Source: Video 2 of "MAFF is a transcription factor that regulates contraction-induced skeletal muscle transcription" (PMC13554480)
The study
The authors ask what MAFF, a small MAF transcription factor, does in muscle cells. They disrupt the Maff gene in C2C12 mouse myoblasts with CRISPR/Cas9 (four pooled guide RNAs; sorted as a mixed population, so some unedited cells may remain), switch the cells to differentiation medium to form myotubes, and apply electrical pulse stimulation (EPS) as an in vitro model of exercise.

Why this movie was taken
It shows the Maff knockout culture during EPS; a companion movie shows control cells. EPS was applied from day 6 of differentiation (20 V, 200 Hz, 5-ms pulses, in 1-s burst trains). It is a single-panel, live transmitted-light view through a 10x objective, taken with a camera adapter on an optical microscope. There is no fluorescent marker in view; the colours are not reporters. No clock, scale bar or stimulus marker is visible in the first and last frames, and the frame interval is not stated.

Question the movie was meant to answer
Do Maff knockout cultures show any visible mechanical response during electrical stimulation, and if so, where in the field and with what timing?

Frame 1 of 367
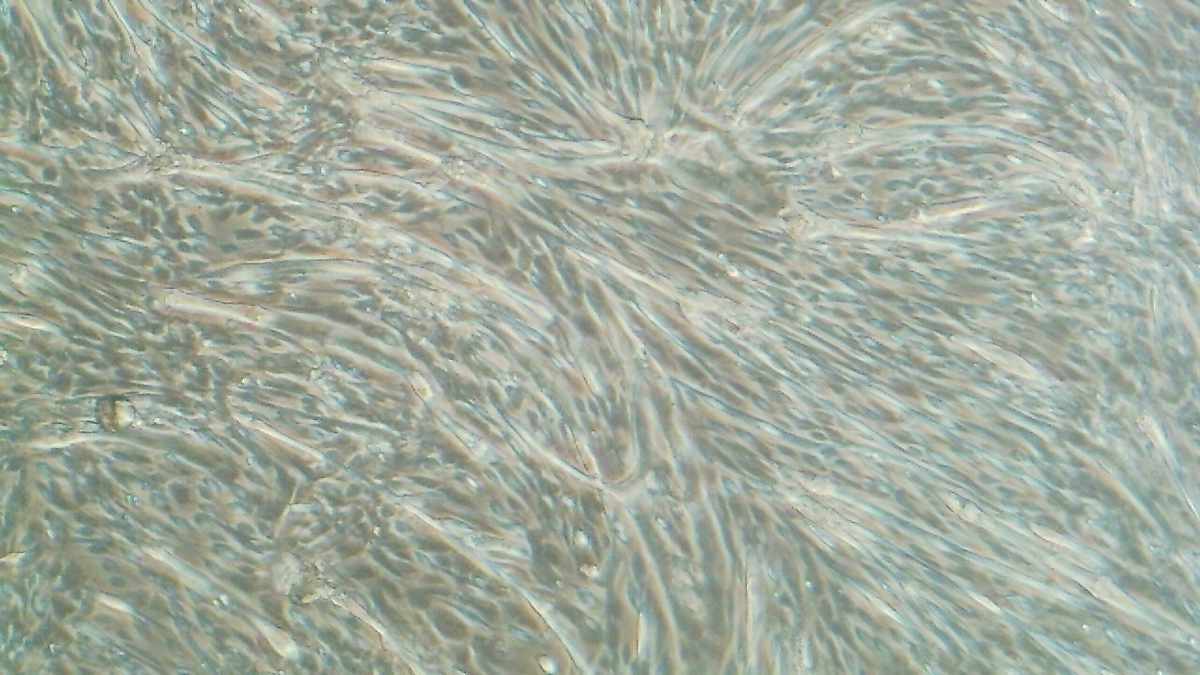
This Maff-edited C2C12 culture is a mixed muscle sheet, in which myoblasts have withdrawn into differentiation and some have probably fused into multinucleated myotubes. Long, broad, pale fibres run in curved bundles among many short spindle-shaped cells, which look like unfused myoblasts or thin early myotubes, though nuclei and sarcomeres cannot be resolved here. Neighbouring cells align locally, and several bundles converge on compact foci, probably adhesion or tension points where a pull would spread to nearby cells.

In mature myotubes, a field pulse depolarises the membrane, Cav1.1 triggers calcium release through RyR1, and calcium-bound troponin lets myosin pull on actin. Visible shortening therefore requires excitability, calcium stores, assembled sarcomeres and anchorage. Within each 1-s burst, 200 Hz pulses should fuse into one sustained contraction rather than separate twitches.

MAFF is a small bZIP protein without its own activation domain, which acts by pairing with partners such as CNC and BACH factors. The test is whether cells lacking it still contract, although unedited cells in the pool could contribute.

The sheet is confluent and attached, with no widespread rounding or detachment. One still frame cannot show whether any fibre is contracting, so this serves as the positional reference.

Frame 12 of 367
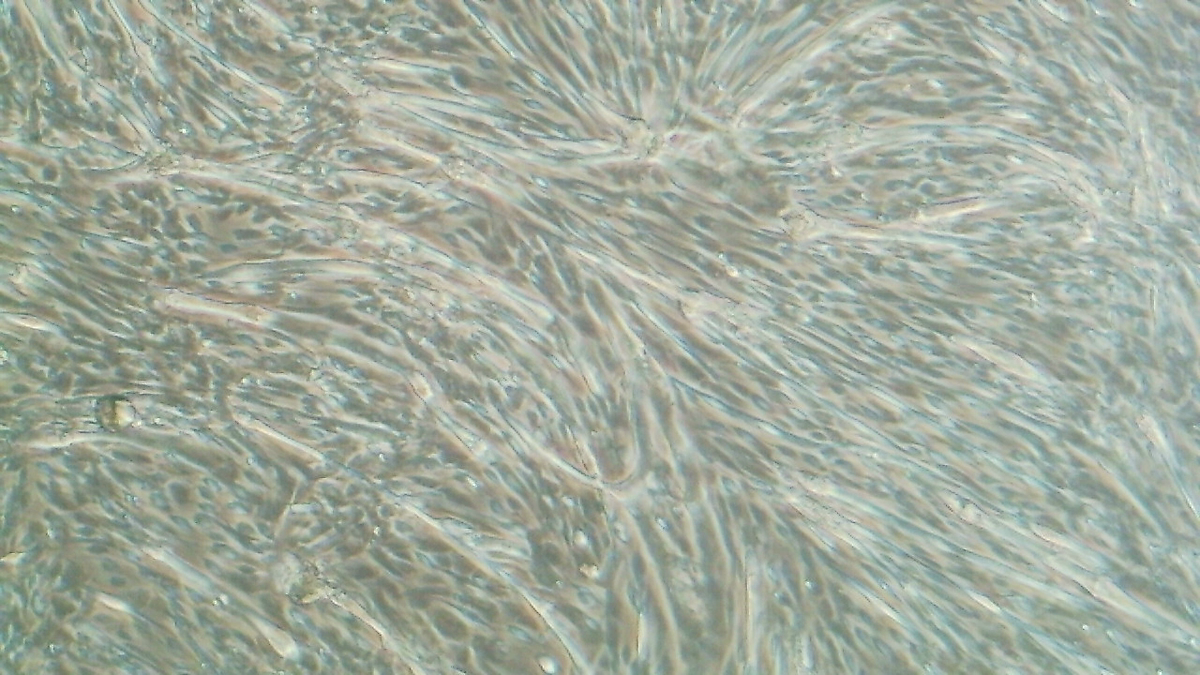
The knockout sheet contracts briefly within this interval. At frame 6 many myotubes shift at once: the cells at the larger convergence focus slide toward the patch beside it, the pale ridge in that patch spreads and the adjoining darker material pales, and the diagonal bundle below moves sideways toward the foci while its far end is drawn back along its axis. Separate fibres on the opposite side of the culture shift in the same step. The movements are small, about a thousandth of the field's width, but they point in different directions along and across different fibres, so dish drift does not explain them.

Cross-bridges pulling in several myotubes at nearly the same moment would do this, with the attached cells moving passively. By frame 12 the patch is already about halfway back, while the bundle still holds most of its shift. Calcium clearance by SERCA would let the fibres release, and differences in load could make some return sooner.

Many spindle cells and several broad fibres do not move, so only part of the sheet pulls. A field pulse could start so many fibres together, but a single event without a stimulus marker could also be spontaneous.

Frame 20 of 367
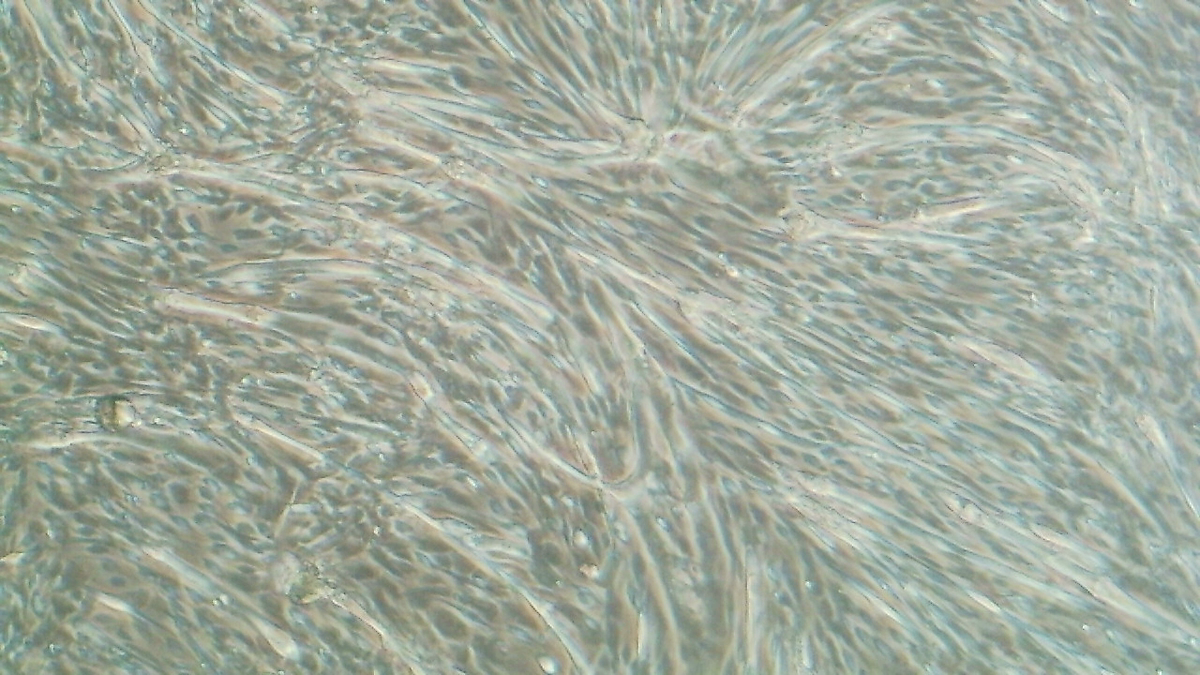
The contracted myotubes release in this interval. The diagonal bundle and the cells at the larger focus keep most of their shift until frame 18, then spring back abruptly at frame 19, leaving only about a quarter of it. The patch between the two foci, which had begun to let go sooner, returns to its narrow pale ridge beside firmer dark material. The separate fibres on the opposite side return over the same steps.

The return toward the starting positions is what elastic, attached cells should do once calcium is pumped back into the sarcoplasmic reticulum and cross-bridges detach. It makes a passive one-way slip of the sheet unlikely. The bundle's longer hold than the patch's could mean slower relaxation in those fibres, or a stiffer load that lags behind the force.

The ridged form of the patch is therefore probably its resting shape and the broader, paler form the pulled one. Whether these fibres lack MAFF or escaped editing cannot be told.

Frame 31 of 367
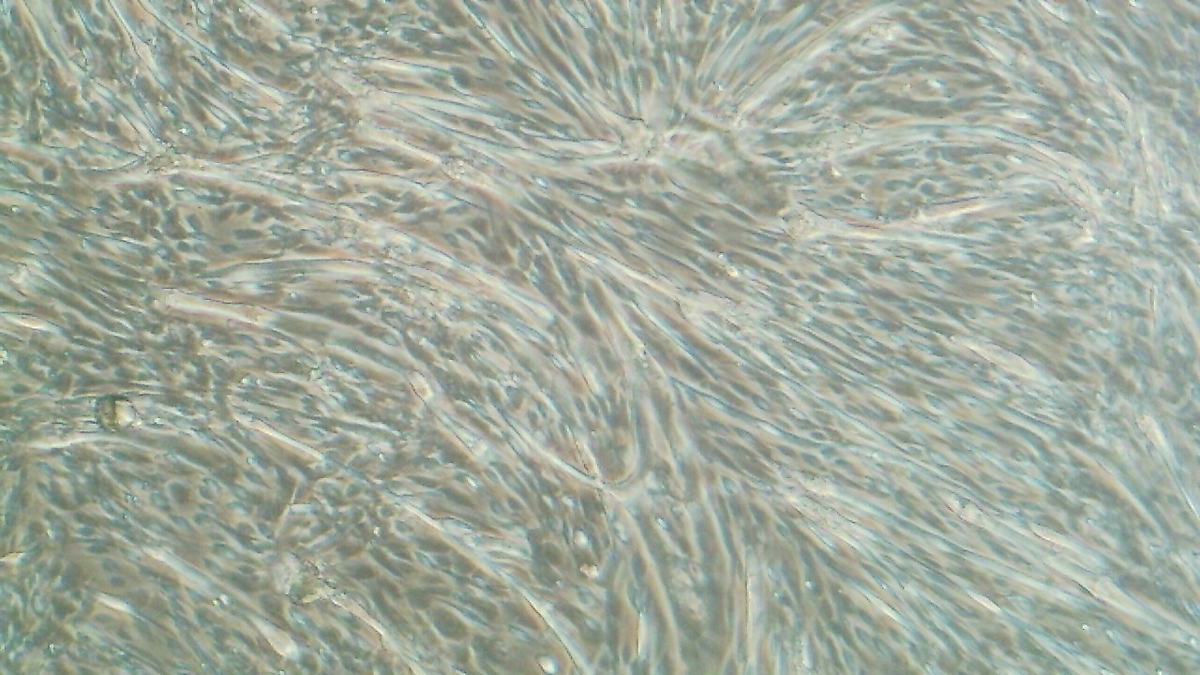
The knockout sheet finishes relaxing and then rests. The last quarter of the shift in the diagonal bundle and at the larger focus disappears by about frame 25, and from there the fibres on both sides of the culture stay at their starting lengths and positions. The patch between the two foci holds its narrow pale ridge.

The slow tail after the abrupt release probably reflects the last cross-bridges detaching as calcium falls, together with elastic recoil of the surrounding cells. Because the fibres return to where they began, the anchors have held and the pull has caused no lasting shortening.

The stillness is thus a resting phase after a completed contraction and not a failure to respond. One cycle cannot show whether the fibres follow bursts or twitched on their own; a repeat at a regular interval would favour pacing.

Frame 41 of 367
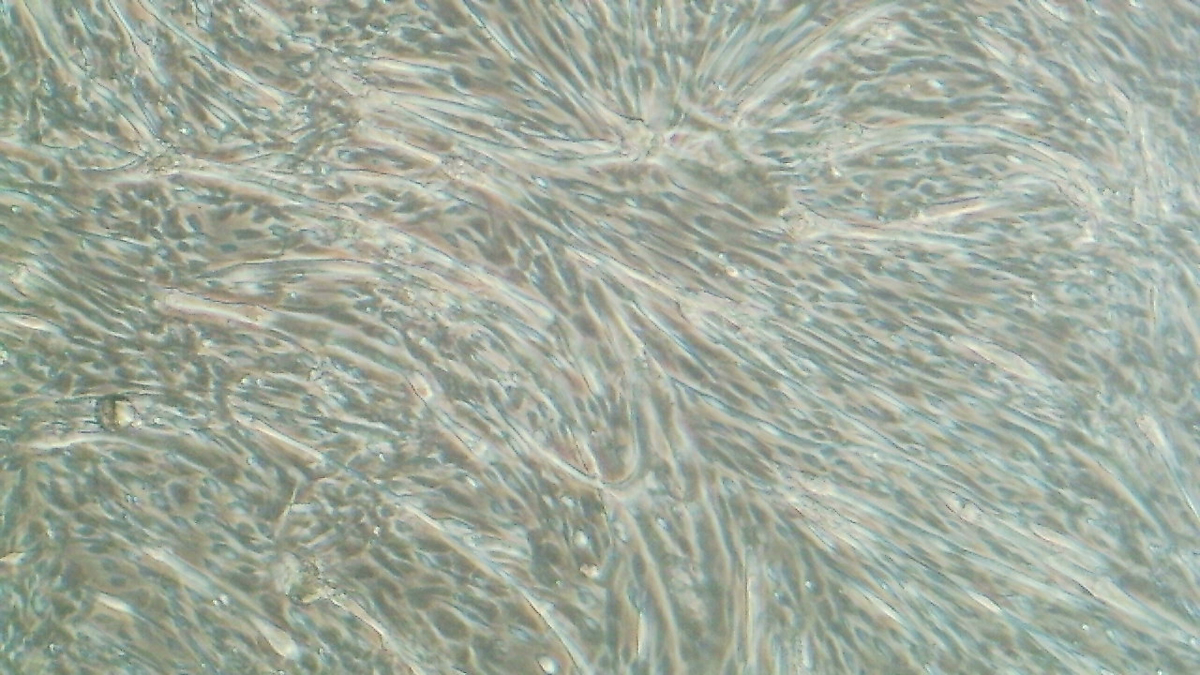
The knockout sheet rests throughout this interval. The diagonal bundle, the cells at the larger focus and the patch between the two foci all stay at the positions they regained after the contraction, and the patch keeps its ridged form.

The quiet extends to the opposite side of the culture. There, the broad pale fibre and the short straight ones, probably myotubes, keep their length and end positions, and the fibres that moved in the earlier contraction are also still. Calcium is presumably back in the sarcoplasmic reticulum, with too few cross-bridges attached to move the anchors.

Rest now has lasted longer than the contraction did. If a pulse train is driving the fibres, this fits a pause between bursts, or the relaxed part of a cycle of brief twitches; if the activity is spontaneous, it is the refill time before the next release. The stillness by itself says nothing about MAFF loss.

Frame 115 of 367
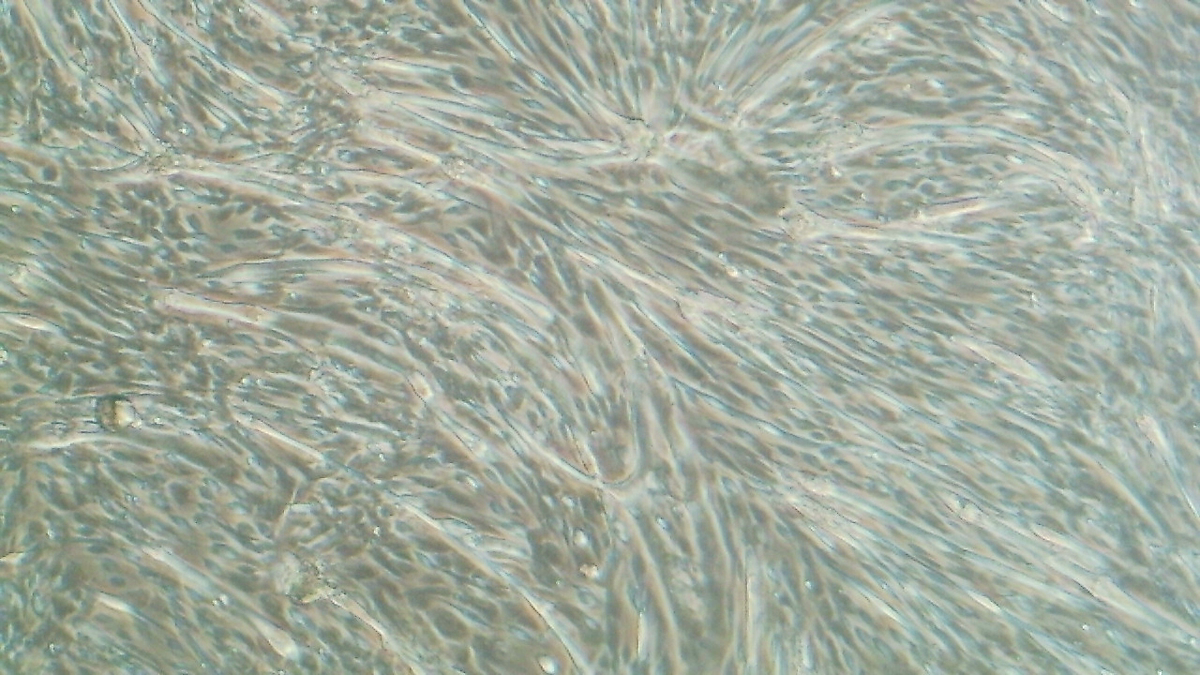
The knockout sheet contracts and relaxes twice in this interval, then rests again by frame 115. The first pull begins at frame 44, deepens at 51 and is mostly released at 57; the second begins weakly at 83, is complete at 89 and has gone by about 102. Each time the same places move: the cells at the larger focus and in the patch beside it, the diagonal bundle and its far end, and separate fibres on the opposite side of the culture.

With the pull at frame 6, the onsets are 38 and 39 frames apart. Repeated calcium release, cross-bridge pulling and SERCA-driven relaxation would give this cycle, and the synchrony of fibres with no visible connection favours a shared trigger such as the field pulses. In other C2C12 work, contractions were synchronised with each electric pulse, although a few myotubes also contracted without stimulation [PMC3534077].

The steeper fibres below the bundle and the broad pale fibre show little or no shift. The sheet returns fully each time, without tearing or contracture.

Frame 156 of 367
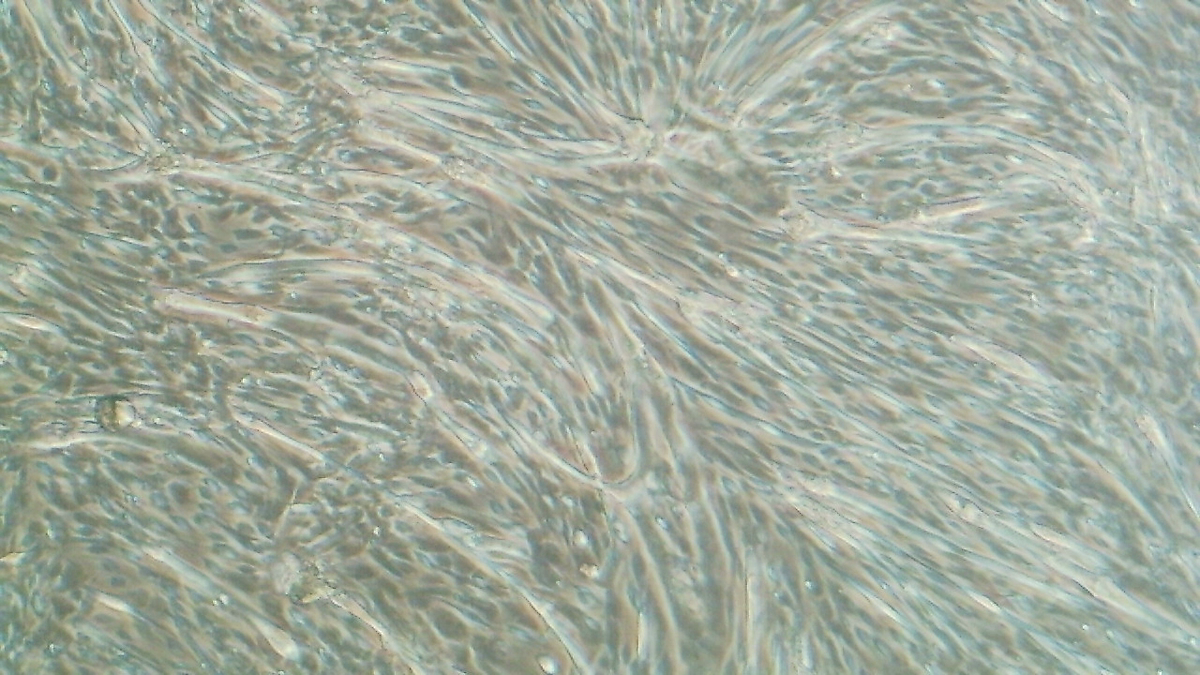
The knockout sheet makes another full contraction and recovers. By frame 128 the cells at the larger focus, the patch beside it and the diagonal bundle have all shifted, with the bundle moving sideways and its far end drawing back along its axis. The shift is about half gone at 134 and absent from about 140, so frame 156 shows rest.

The pull matches the earlier ones in place, direction and size, which means the same myotubes have reloaded their calcium stores and their sarcomeres can work repeatedly. Fibres at the far sides of the culture move in the same step, faster than force would be expected to spread through still cells between them, so they are probably triggered together.

The steeper fibres below the bundle stay put, even though they cross or adjoin moving cells. They may be unexcited, too immature to pull, or firmly anchored and nearly isometric. No shortening accumulates between cycles, so there is no contracture, but the effect of MAFF loss still needs the control.

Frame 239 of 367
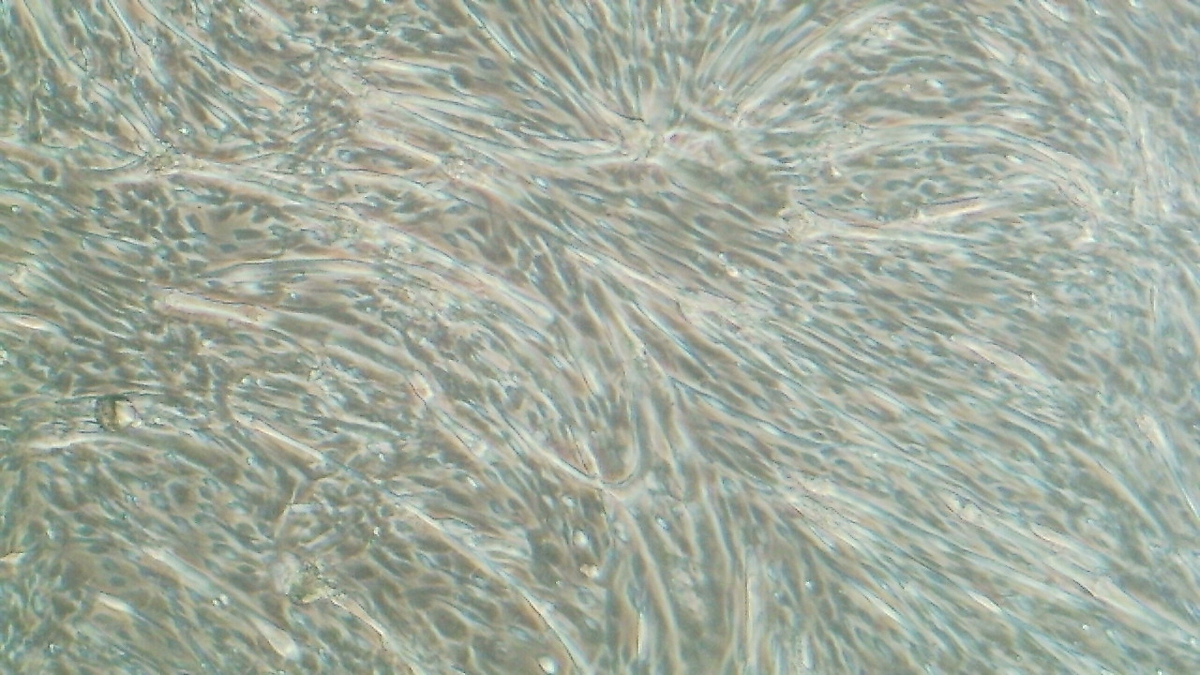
The knockout sheet completes two more contraction cycles, then rests from about frame 223 to frame 239. The pulls begin near frames 166 and 203, each holds for about 13 frames, and each ends with the fibres back in place. The cells at the larger focus, the patch beside it, the diagonal bundle and scattered fibres on both sides of the culture move together every time.

Spacing of 37–38 frames continues the earlier rhythm. The hold lasts about a third of a cycle, long enough for either a fused contraction or a slower twitch; without a frame rate these cannot be separated, nor can the hold be matched to a 1-s burst.

In other C2C12 work, stimulation training promotes sarcomere assembly and increases the number of contractile myotubes, which otherwise often stay immature [PMC4650824]. A sheet where some fibres pull and many lie still would fit such uneven maturity, though isometric loading or poor excitation could also silence individual fibres. The pull neither fades nor grows from one cycle to the next.

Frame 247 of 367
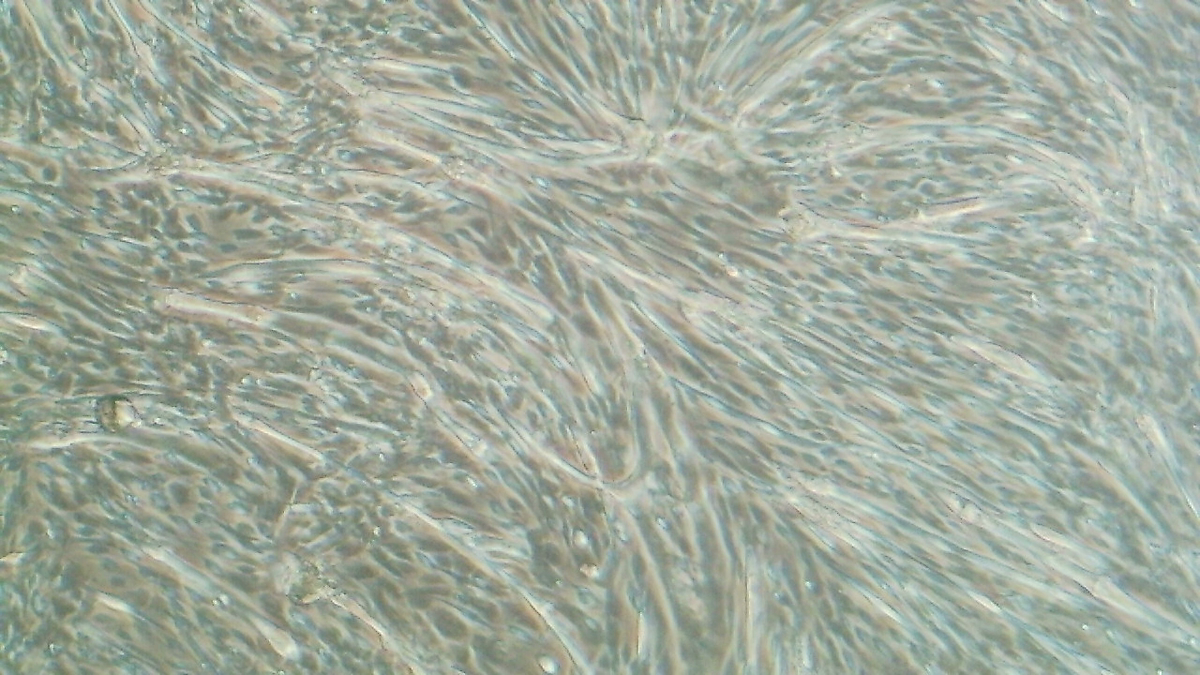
The knockout sheet begins another contraction. From frame 242 the diagonal bundle shifts sideways toward the foci and its far end starts back along its axis, reaching about 40% of the usual displacement by frame 247. The cells at the larger focus and in the patch beside it start in the same step, and fibres on the opposite side of the culture also begin to move.

The onset comes 39 frames after the last one, so the rhythm continues. Partial displacement across many separated fibres fits the rising phase, as calcium reaches troponin and the first cross-bridges take up slack in the attached cells. Joint onset argues for a shared trigger over one local pull dragging its neighbours.

The steeper fibres lower in the sheet and the aligned field beyond the second focus stay still. No release is seen yet. Without a pulse marker, pacing by the stimulus remains an inference, and the share of unedited cells among the moving fibres is unknown.

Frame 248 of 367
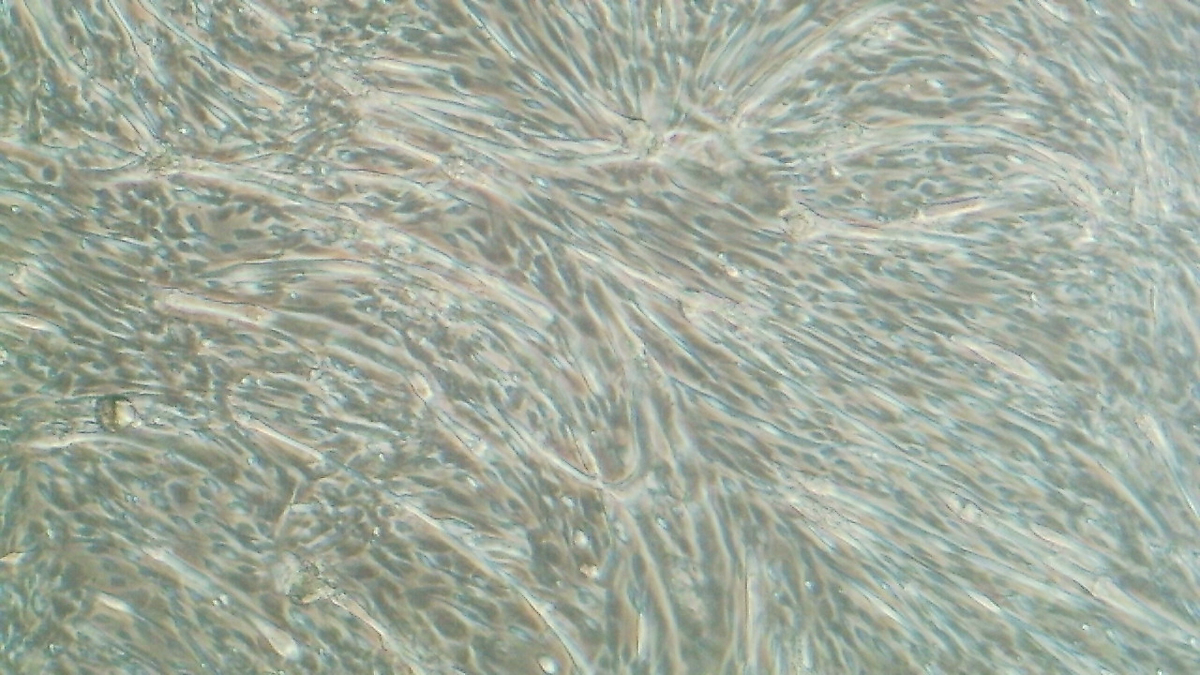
The contraction that began at frame 242 completes in this single-frame step. The diagonal bundle more than doubles its displacement, its far end is drawn further along its axis, and the cells at the larger focus slide farther while the patch between the two foci takes its broad, pale form. Fibres on both sides of the culture deepen their shift together.

The jump is less sudden than it looks, because the recording shows a new camera image only about every six frames. The real rise therefore falls somewhere within that gap, which is compatible with cross-bridges loading progressively as calcium rises.

The displacement now equals that of earlier cycles, so each stimulus or spontaneous release seems to recruit the same set of fibres to a similar level. The steeper fibres below and the aligned cells beyond the second focus still do not move. Force reaches neighbours close to the active fibres but does not visibly cross the sheet.

